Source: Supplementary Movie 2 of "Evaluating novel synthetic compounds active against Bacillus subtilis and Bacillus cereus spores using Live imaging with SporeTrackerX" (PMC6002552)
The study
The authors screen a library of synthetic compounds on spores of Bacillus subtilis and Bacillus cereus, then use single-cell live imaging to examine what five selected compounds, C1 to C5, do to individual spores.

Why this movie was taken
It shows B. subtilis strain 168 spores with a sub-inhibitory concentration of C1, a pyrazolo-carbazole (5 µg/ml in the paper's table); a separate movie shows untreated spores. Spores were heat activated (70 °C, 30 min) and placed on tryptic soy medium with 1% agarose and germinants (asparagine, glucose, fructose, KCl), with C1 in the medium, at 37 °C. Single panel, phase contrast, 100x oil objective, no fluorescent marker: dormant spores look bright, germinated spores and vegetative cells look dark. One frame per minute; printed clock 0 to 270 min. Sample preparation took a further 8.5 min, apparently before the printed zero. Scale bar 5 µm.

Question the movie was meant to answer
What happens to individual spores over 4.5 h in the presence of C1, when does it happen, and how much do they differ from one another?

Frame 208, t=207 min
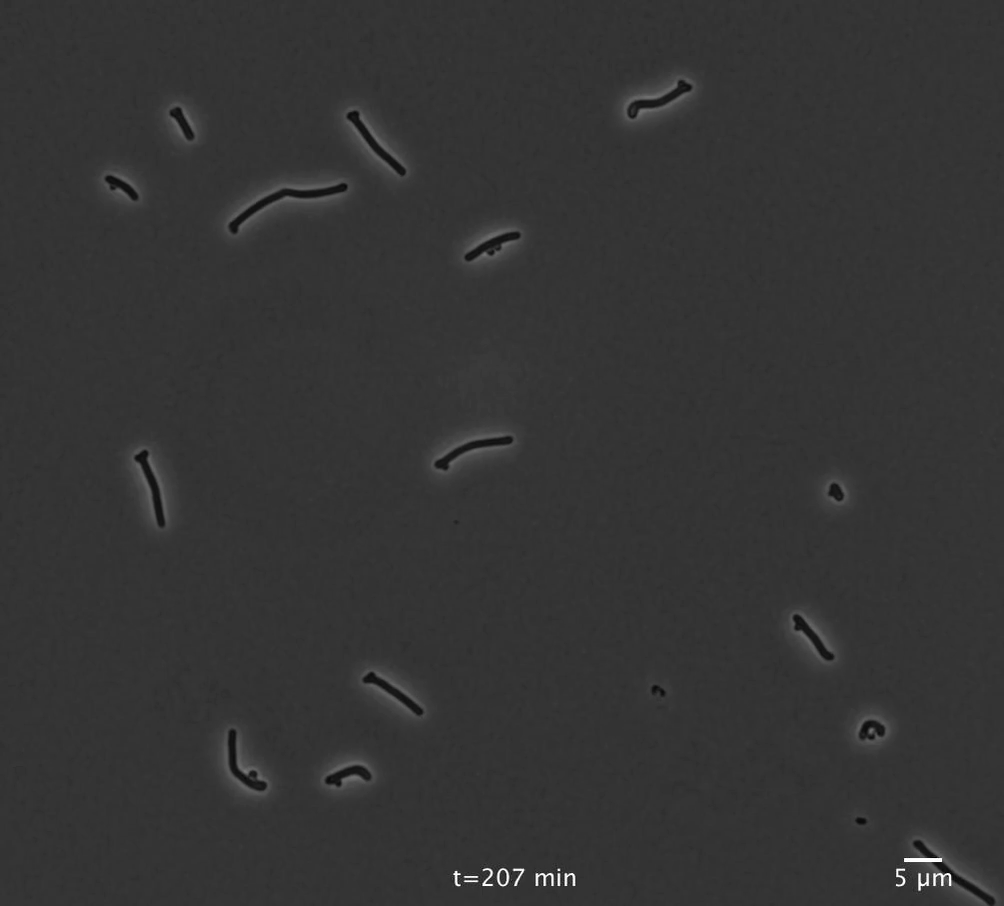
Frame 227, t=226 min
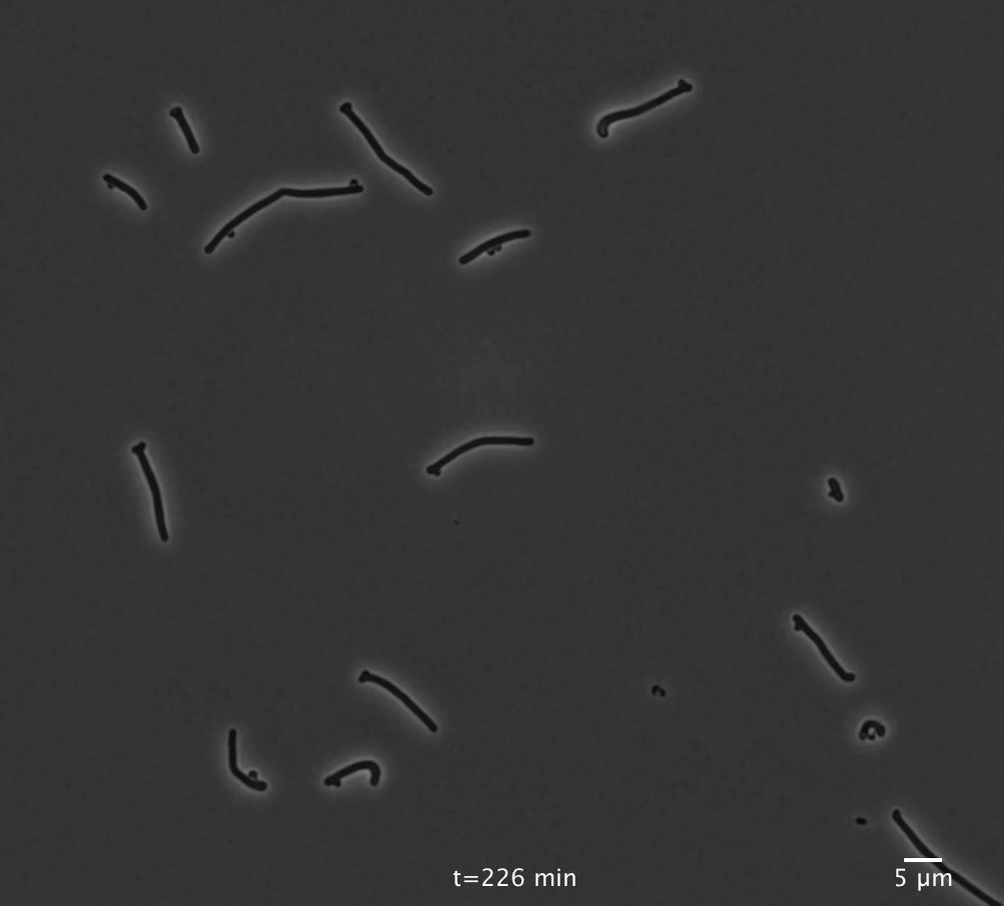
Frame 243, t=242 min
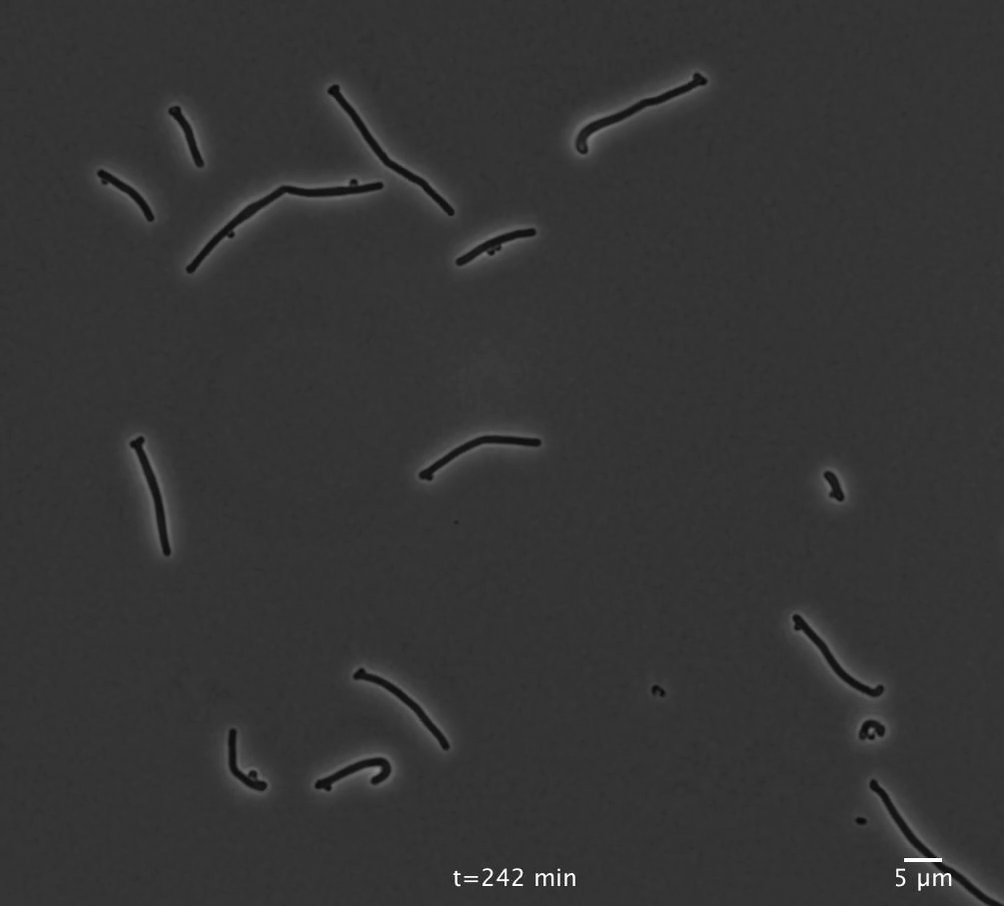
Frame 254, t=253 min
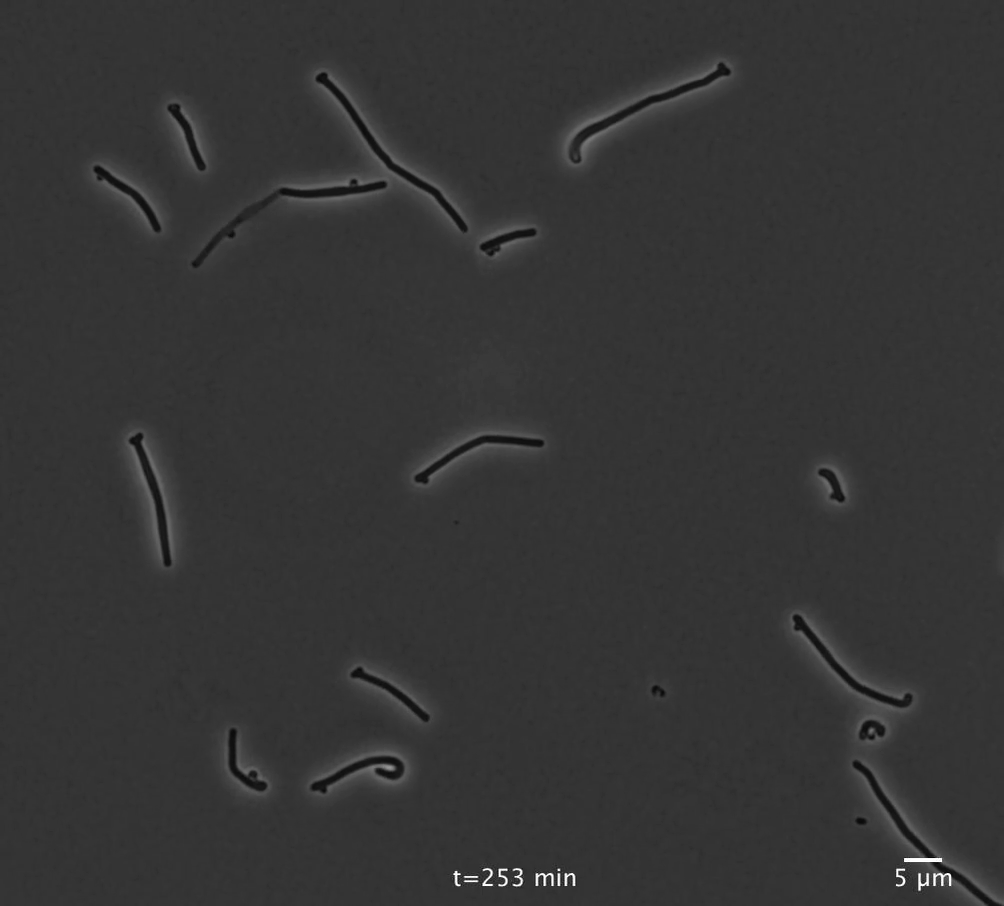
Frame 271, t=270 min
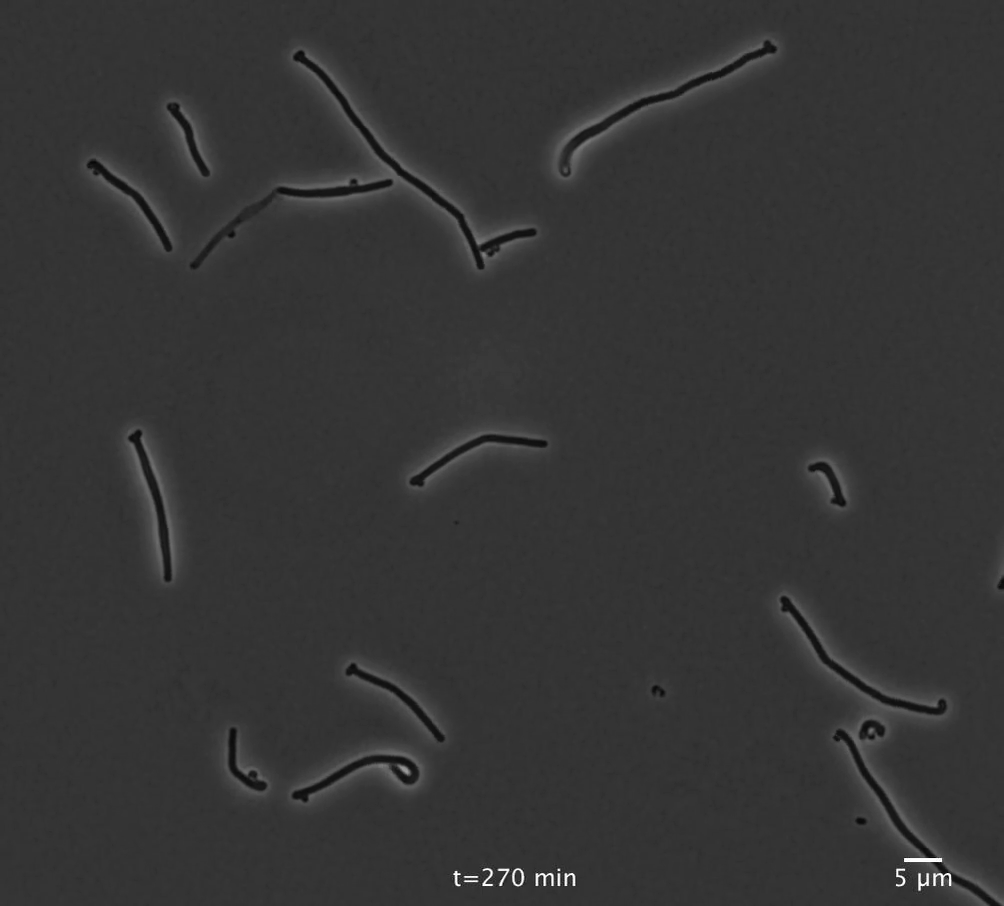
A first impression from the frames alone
Lysis reveals the compartments: about 14 µm of one chain empties as a unit, against about 4 and 6 µm in two others. Seen: the inner part of the left half widens and pales from about 235 min. The tip retracts at 244-245 min, and the whole half, roughly 14 µm, fades to a ghost that stops sharply at the kink, while the right half stays dense. The two-knob cell loses about 4 µm and the lower-centre rod about 6 µm. Known: cytoplasm cannot leak across a completed septum. Inference: the boundary at the kink is a closed septum, but the emptied half is longer than an ordinary B. subtilis cell. It may therefore have been one under-septated filament rather than a chain of several cells, which would mean C1 lets growth run ahead of division in some cells. One speculative route is that a flat carbazole-like compound damages DNA, and the SOS response then delays division and induces a lytic prophage, linking filamentation to ghosts. Against a single compartment, the outer part of the ghost stays slightly darker than the part near the kink. That could mean a second septum and two successive failures.

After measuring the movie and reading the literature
Half a bacterial chain shrinks, then empties together
In one Bacillus chain grown with compound C1, one half suddenly shortened by about 9%, stayed dense for about four minutes and then emptied along its whole 16 µm while the other half stayed intact, but the movies cannot show whether C1 made that half abnormally long by blocking cell division.

What cannot be decided comes first. The reader asked whether C1 made an abnormally long, undivided cell. That needs a membrane dye. My phase-contrast substitute, a search for breaks along rods, misses the kink that is almost certainly a septum, so it cannot compare treated with untreated.

The event itself is real, in one cell. The left half of the chain bulges from about frame 237, grows to 17.1 µm, then shortens 9% between frames 245 and 246 while the right half barely moves. It stays dense until frame 249 and fades along its whole length around frame 250. The ghost's edge stays at the kink for 21 minutes and the right half stays dense and lengthens slightly. A sharp edge alone proves little, since in one C4 rod such an edge creeps, but a fixed edge beside an intact neighbour makes a closed septum very likely.

Was the half one compartment? The common fade time and the small shift of the bulge at the shortening favour it. A dark band near mid-half, where the first paling also stops, speaks against. A single compartment or one with an unfinished septum fits slightly better than two cells failing together.

Did C1 cause the length? The untreated movie is mixed. One rod shows its first visible mid-rod break when its halves are about 13-15 µm, and two rods give no detected break at 20 and 28 µm, but another, 30-35 µm long, carries marks every 7-9 µm. The same group's earlier paper reports undivided filaments in rich solid medium without drug. So a drug effect on division is neither shown nor excluded. SOS and prophage are untested; bulging before lysis fits the authors' own suggestion of a weakened wall.

Fig. 8 of the source paper shows this very cell, and the text gives bulge then lysis. Figs 3, 5 and 6 plot outgrowth, germination, burst and generation times, not lysis.

What remains is the order of shortening and leakage. It is not general: shortening came first in 1 of 3 measured C1 events and 2 of 6 in C4, and the fade was delayed by more than two minutes in 1 of 3 and 1 of 6. No lysis was found in C3, or in untreated cells before they crowd. This is a modest addition to a published event.

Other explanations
1. Two neighbouring cells with a septum at about -55 px, failing in turn: about 35%. FOR: cross-band, sharp edge of the frame-246 paling, darker outer ghost. AGAINST: both parts fade at 250 ± 0.5 min in most windows, and contraction seems shared. An unfinished septum would meet both.
2. Ghost edge is a retracted protoplast, not a septum: about 5% at the kink. In the C4 rod a sharp ghost edge creeps from y about 845 to 822 between frames 257 and 260. Here it is fixed for 21 min beside a dense survivor.
3. DNA damage, SOS and prophage lysis: under 5%; no reporter, untested. A bulge before lysis fits wall failure better.
4. Focus, drift or video artefact: under 3%; the right half is unchanged in the same frames apart from a jerk of 1-3 px.

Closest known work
PMC6002552 (source, opened): same cell, bulge then lysis in Fig. 8. Left as new: the unit length, the shortening and the delay before leakage, for this one C1 cell. PMC3607599 (same group's earlier method paper, opened in passages): undivided chains or filaments of B. subtilis in complex solid medium without drug, called common; no lysis analysis. PMC12041025 (listing only, not opened): rapid lysis after peptidoglycan inhibition, other agents. PMC13396833 and PMC11841131 (listings only): YneA division block and SOS-induced prophage lysis, the reader's route. Search for carbazole action returned nothing on this compound.

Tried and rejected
Two-step lysis as the rule: rejected. No clear shortening before loss in the C1 lower-centre rod (138.2, 138.2, then 87.2 px), little in the two-knob rod (91.6 to 89.0 px, 3%, one frame before), none in the C4 loop cell, the rod losing its middle at frame 245, the upper rod or the long rod at frames 267-268.
Automatic septum detector: rejected, misses the kink and is confounded by spore coats.
Travelling or stepped leak: none beyond the bulge's own dip.
Width as a pressure gauge on the outer part: confounded by the halo.
First length segmentation used a wrong threshold and was discarded; first crops missed two cells, redone.
Loss detector: C3 hits are motion; untreated hits after frame 166 are taken as motion in crowded colonies.

